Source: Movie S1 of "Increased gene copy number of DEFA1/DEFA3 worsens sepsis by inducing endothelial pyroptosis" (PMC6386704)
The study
Mice naturally lack neutrophil defensins. The authors compare wild-type mice with transgenic mice carrying low or high copy numbers of human DEFA1/DEFA3, after sepsis caused by cecal ligation and puncture (CLP) or after a sham operation.

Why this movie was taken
It is the wild-type CLP movie in a set covering three genotypes, each after CLP or sham. A mesenteric vessel of a living, anaesthetised mouse is filmed by two-photon microscopy 72 h after CLP. Red is rhodamine 6G, injected intravenously to label leukocytes. Single panel with a grid; the small box at top right is an overview of the same view. There are 50 frames; the printed clock runs from 0 to 2 min 42 s, about 3.3 s per frame. Scale bar 100 µm. The authors count a cell as adherent if it stays still along the inner vessel wall for at least 1 min.

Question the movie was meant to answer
How do labelled leukocytes move in the vessel, and do any stay in place at its wall, and how many?

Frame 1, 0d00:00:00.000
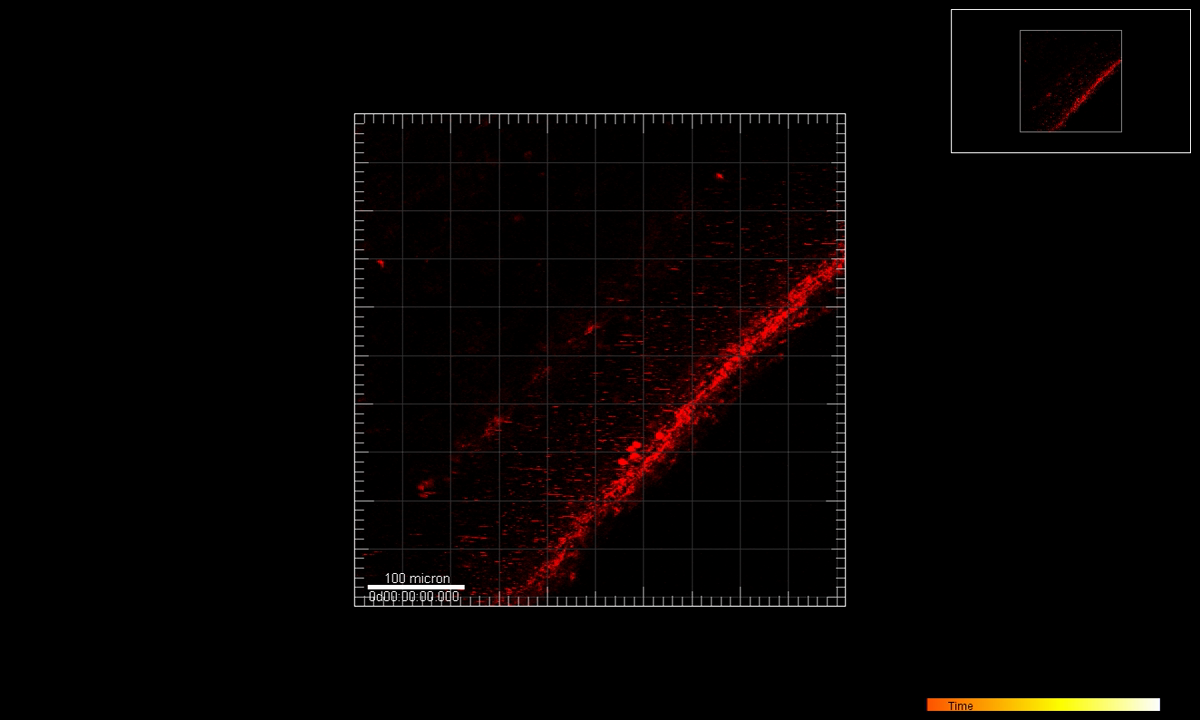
A mesenteric vessel carries blood between two walls, one brightly labelled and the other faint, roughly 140 µm apart. Its wall is lined by endothelium. In inflamed venules generally, endothelial selectins catch passing leukocytes and make them roll; chemokines then activate leukocyte integrins, which bind endothelial ICAM-1 and stop the cell, often before it crawls or leaves the vessel. Three days after CLP, gut bacteria and cytokines could have activated both partners. This wild-type mouse has no neutrophil defensins, so it shows how much adhesion sepsis produces without them.

Blood appears to be flowing: the lumen is filled with short streaks, all parallel to the scan lines rather than to the vessel, as expected when cells cross the beam too fast to be drawn whole. Some may be platelets, since rhodamine 6G enters mitochondria and is not leukocyte-specific. For the same reason the dense, grainy wall band probably includes endothelial or other wall cells and cannot be counted as adherent leukocytes.

Against the luminal side of that wall sits a small group of about five rounded bodies, each near 10 µm, the size of leukocytes. Their intact outlines mean they are moving much more slowly than the stream, but one frame cannot separate slow rolling from firm arrest; that requires at least a minute in place.

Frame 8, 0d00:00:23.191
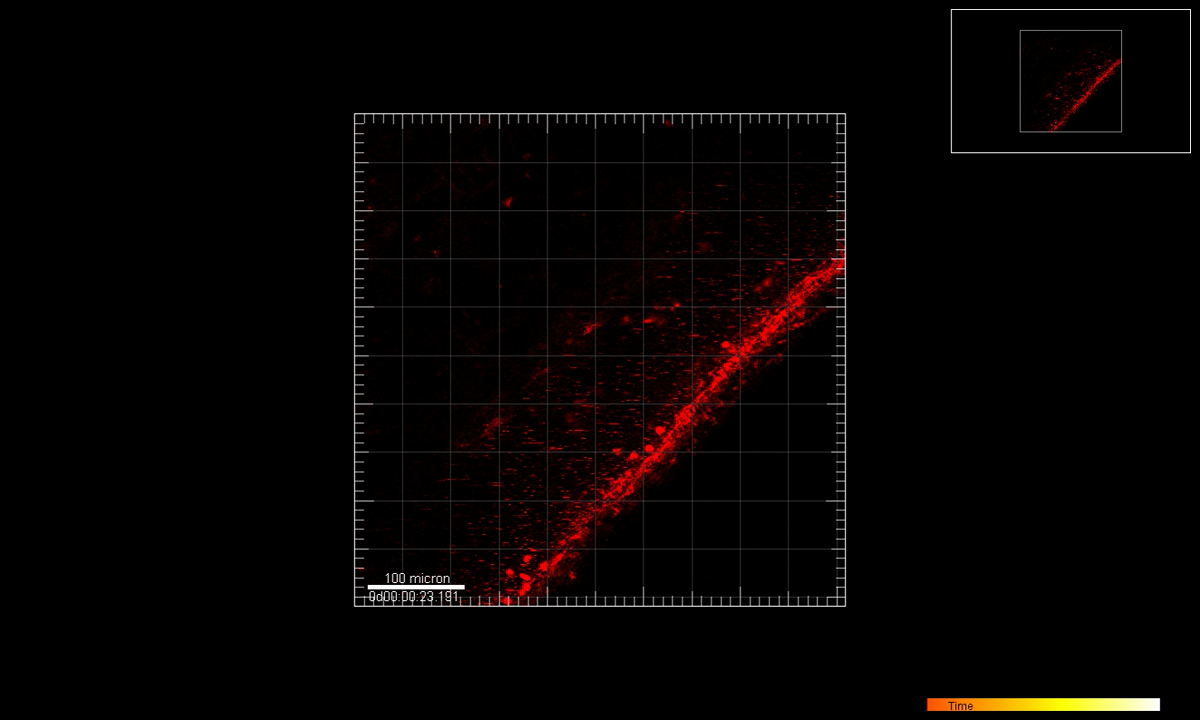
Most leukocytes are passing along the endothelium without settling, but one may already be held. Of the five-cell group at the middle of the bright wall, all but one had gone by the next frame, 3.3 s later. The remaining body, about 10 µm across and standing on the wall's luminal face, keeps its place to within 1–2 µm through all 23 s while other cells come and go around it. A leukocyte stopped by integrins, probably on ICAM-1, would behave this way; a wall cell bulging into the lumen is the main alternative.

Different clusters then appeared at mid-wall, farther down near the vessel's lower end and, briefly, along the faint opposite wall. Three of the roughly four cells now at mid-wall are therefore probably new arrivals. Cells that keep round outlines yet shift this far between frames fit fast rolling or slow near-wall flow, probably tens of micrometres per second. In mouse mesenteric veins elsewhere, leukocytes rolled at about 60 µm/s at rest and 7 µm/s after endotoxin (PMC3919751). Rolling would mean that selectin bonds form and break under shear, but the sampling is too coarse to see those contacts.

The grainy wall band keeps its position, which supports reading it as mostly wall tissue. With only 23 s elapsed, no cell can yet meet the one-minute criterion.

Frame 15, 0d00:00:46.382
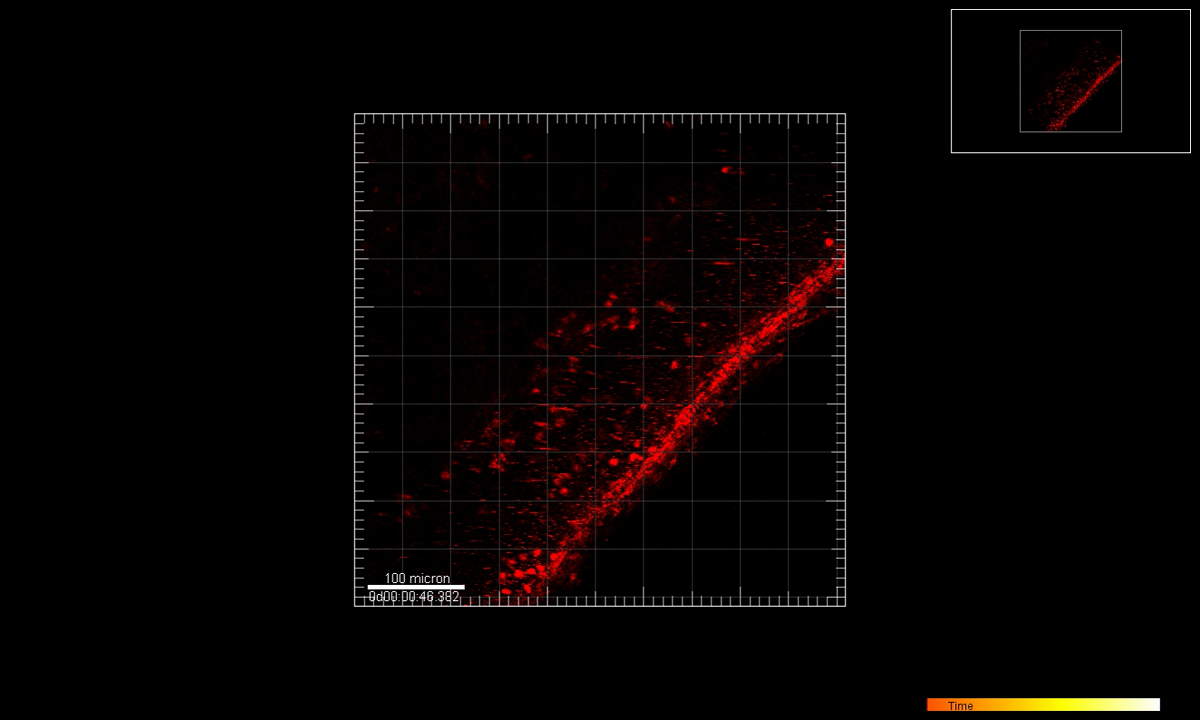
More leukocytes are now travelling near the vessel walls, and nearly all turn over too quickly to count as adherent, while one body stays put. At mid-wall, a group of about ten rounded cells replaced the earlier ones within 3.3 s, and only two or three remained one frame later. One of those is the 10 µm body on the wall's luminal face, which has now kept its place for 46 s through every change of neighbours. Its visitors favour brief selectin-type contacts, or simply slow near-wall flow; its own persistence fits integrin-mediated arrest, although a bulging wall cell is not excluded.

From about 40 s, rounded cells also appear away from the bright wall. By 46 s they are scattered through the lumen and along the faint wall, with about ten crowded at the vessel's lower end. A passing wave of leukocytes or a momentary drop in flow could explain this, as could a slight focus shift toward cells on the vessel's roof or floor.

A few dim, irregular patches on the faint wall recur in place; they are probably wall tissue, though stationary cells are possible. With 46 s elapsed, the one-minute test still cannot be applied.

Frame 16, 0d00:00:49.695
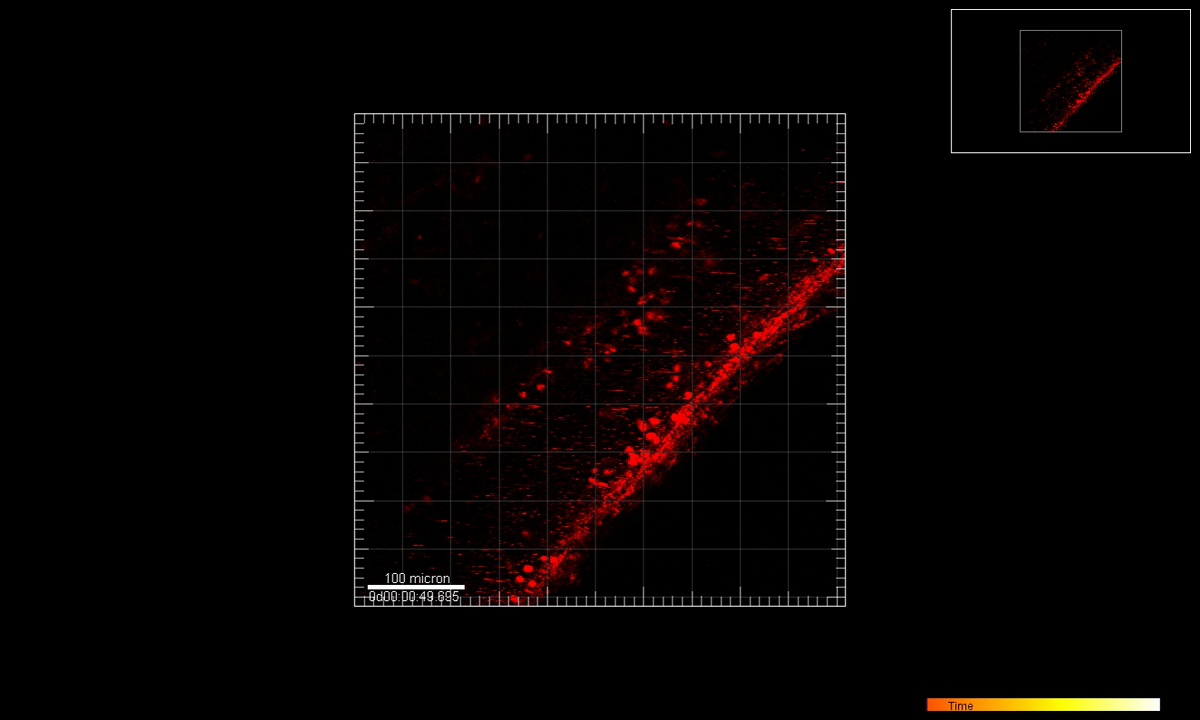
Leukocytes are still arriving in numbers and now lie mainly along the two walls, which fits margination: in flowing blood generally, red cells crowd the centre and push leukocytes toward the endothelium, where selectins can catch them. About a dozen rounded cells, some touching, now line the middle of the bright wall, where only about three sat 3.3 s ago. A similar loose group has appeared along the upper part of the faint wall, while the crowd at the vessel's lower end has thinned to about five.

The lumen between them has lost most of its rounded cells but keeps its short streaks, so blood is still moving and complete stasis is unlikely. A wave of slow, near-wall leukocytes is therefore the better explanation, though a partial slowing or small focus shift remains possible. If the lower-end cells supplied the mid-wall group, they covered roughly 150–200 µm, about 45–60 µm/s, but individual identities cannot be matched. The newcomers show no arrest; they crowd around the one body that has stayed in place since the start, now for 50 s.

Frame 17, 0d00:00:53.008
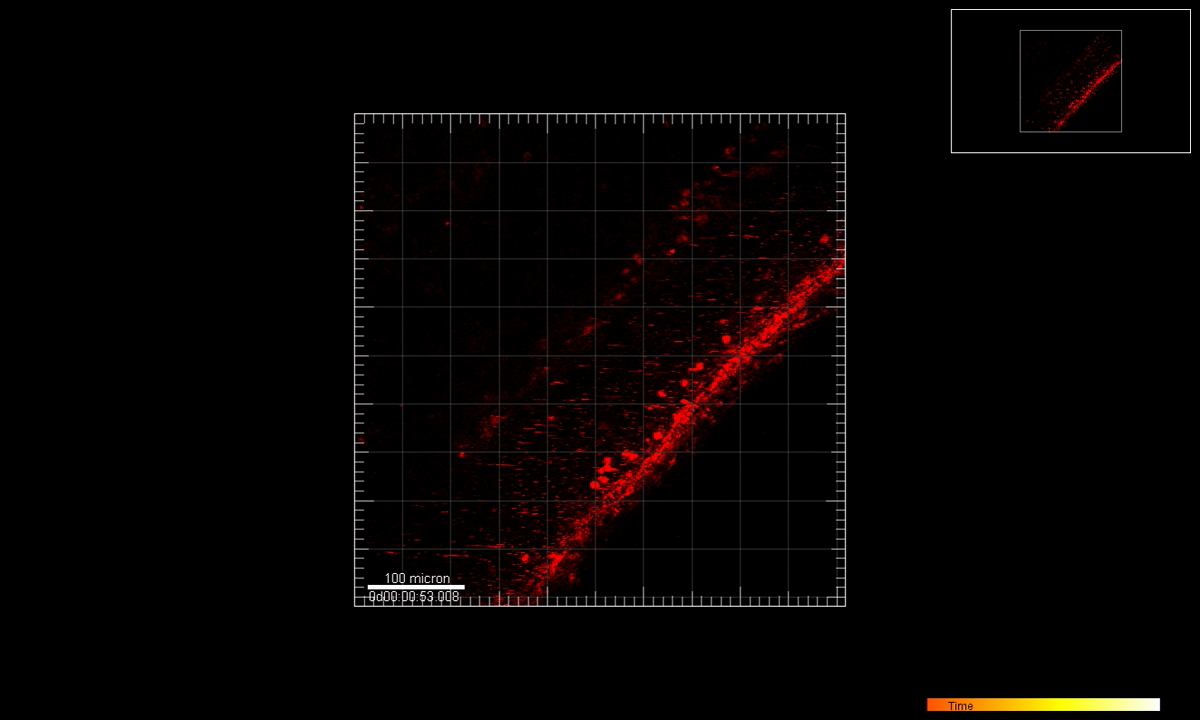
The wave of slow leukocytes is thinning, so the endothelium is releasing most of the cells it meets or never held them. The dozen crowded at mid-wall are down to a looser row, with a new clump of about six touching cells just below. The lower end keeps one of its five, and the rounded cells inside the faint wall have cleared, leaving a dim string closer to its upper part. Streaks still fill the lumen, so blood keeps moving, and the little-changed bright wall argues against a large focus shift.

The long-standing body now lies at the upper edge of the new clump and has kept its place for 53 s as the wave passed over it. That is too long for an ordinary selectin pause and fits integrin arrest, unless it is a wall cell. One or two other mid-wall cells sit within about 5 µm of earlier positions, but replacement by newcomers is equally possible for them. Two dense patches, at mid-wall and near the lower end, did not move; they are probably wall tissue, though adherent cells cannot be excluded.

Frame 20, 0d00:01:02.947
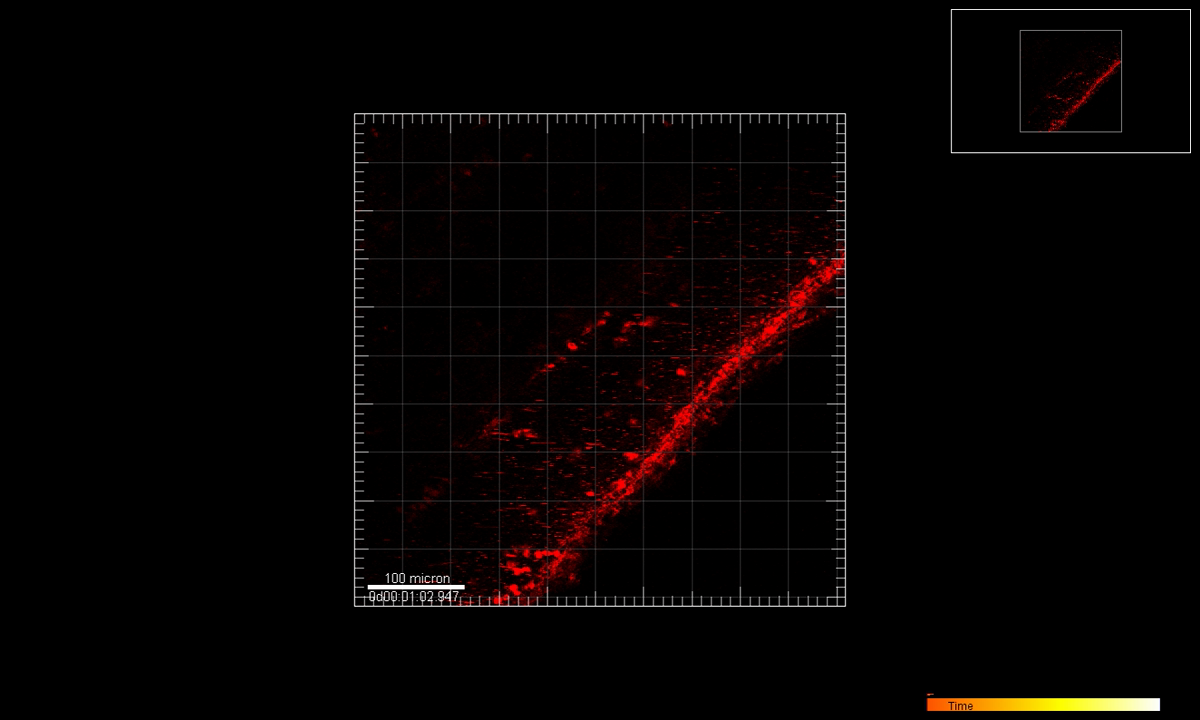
The endothelium still lets most leukocytes pass, but one body on it has now stayed for a full minute. The six-cell clump beside the bright wall was almost gone by 56 s, as were the cells along the upper faint wall. The rounded body at the clump's upper edge remains, in the place it has occupied since the first frame. At 63 s it meets the authors' time criterion for adhesion, the only survivor of the original five-cell group. Its size and its position on the luminal face suit a single leukocyte stopped by integrins, probably on ICAM-1. Rhodamine 6G alone cannot exclude a fixed wall cell.

A second wave then arrives within 3.3 s: about ten cells crowd the lower end and a loose string appears along the middle of the faint wall. Several are drawn out along the scan lines, so they are moving. Their bunched arrival suggests pulses of leukocytes or of flow rather than steady recruitment.

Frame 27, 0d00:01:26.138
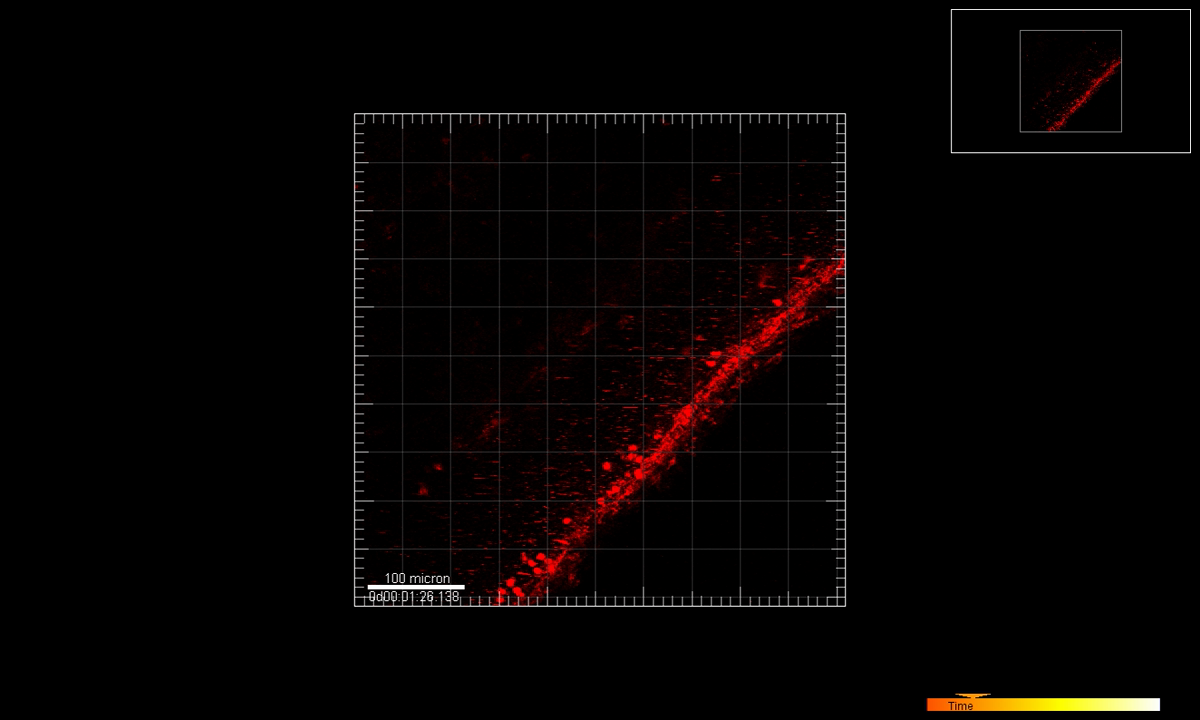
Leukocytes keep sweeping along the endothelium, with one held among them. The faint-wall string was gone within 3.3 s, so those cells were not adherent. A mid-wall group of about ten formed at 66 s, and by 70 s about five cells lay farther up the bright wall. If these belonged to the wave first seen at the lower end, it travelled up the wall at roughly 40–50 µm/s, close to the earlier estimate. That would suit fast rolling or near-wall flow, but neither identity nor direction is proven.

The held body is unmoved at 86 s, while its neighbours come and go. Its outline seems to change because passing cells touch it; between visits it returns to the same compact, roughly 10 µm shape. A favoured catching site refilled by newcomers would leave gaps, and none has appeared, so integrin arrest of one leukocyte is the better reading, with a fixed wall cell the main alternative.

By 86 s, about eight cells again line mid-wall and a similar number the lower end, so supply is pulsed and none of these newcomers yet meets the one-minute criterion.

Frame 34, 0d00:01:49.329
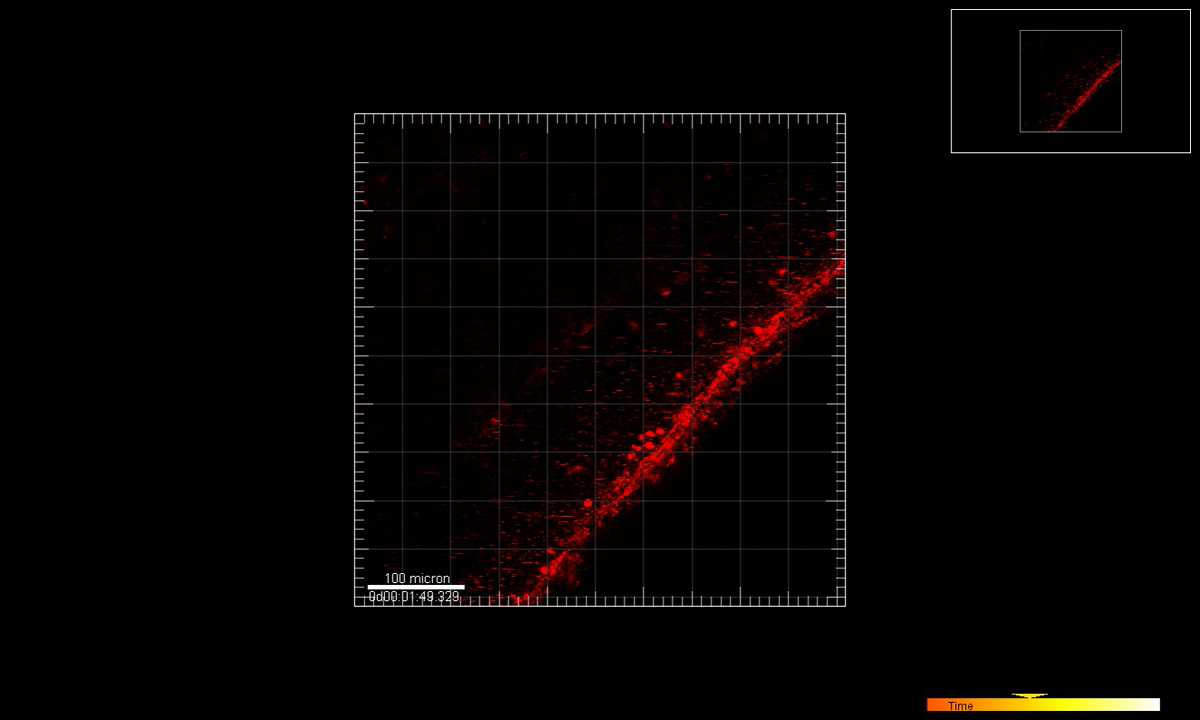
Leukocytes are travelling along the endothelium in two successive waves, and neither wave settles. About ten cells at the vessel's lower end at 86 s were followed by roughly a dozen at mid-wall at 89 s and five or six farther up the bright wall at 93 s. By 99 s only about three remained at mid-wall. The sequence then repeated: cells gathered at the lower end at 103 s, about fifteen lined mid-wall at 106 s, and about six remain there now.

This repeated order strengthens the case for travel up the wall, at roughly 40–50 µm/s, which suits fast rolling on brief selectin bonds or slow near-wall flow. Individual cells still cannot be matched. The irregular pulses may reflect upstream release or varying flow.

The held body withstands both waves. At 93 s a cell smeared along the scan lines lies across it, and at 106 s several crowd it, yet after each pulse the same compact body stands in the same place, now for 109 s. Moving cells sliding past a stationary one explain the changing outlines better than a site that is merely revisited.

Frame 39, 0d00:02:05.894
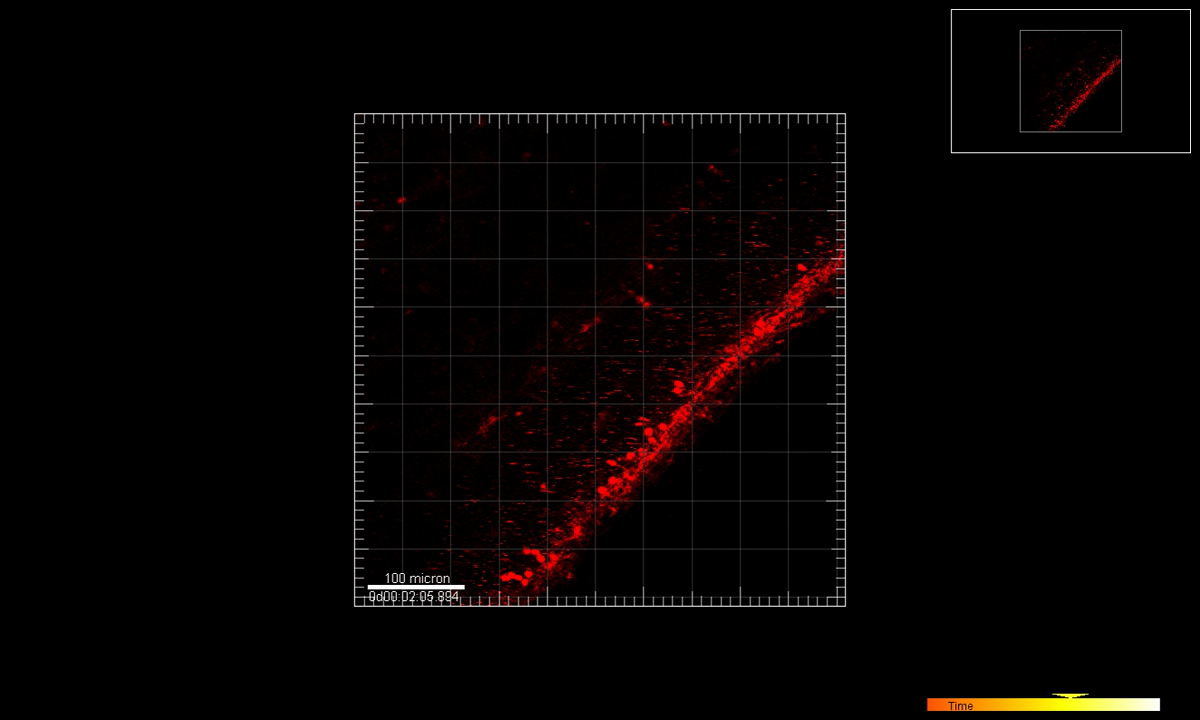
Leukocyte traffic along the endothelium nearly stops and then builds again, which is strong evidence that most earlier cells were passing, not adherent. By 113 s the mid-wall group of about six is down to two or so, with one near the lower end, while streaks still fill the lumen. About seven cells gather at the lower end at 116 s and roughly five line mid-wall at 119 s, repeating the earlier order. By 126 s about a dozen cells line mid-wall while eight to ten crowd the lower end, so pulses now overlap, probably because upstream supply has risen or near-wall flow has slowed.

The lull also tests the held body. At 113 s it stands almost alone at mid-wall, compact and bright, with few leukocytes left to replace it, and it keeps that place through the next pulse to 126 s. That makes replacement at a favoured selectin-binding site very unlikely. It has now been still for twice the authors' minute, as an integrin-held leukocyte would be, although a fixed wall cell would look the same.

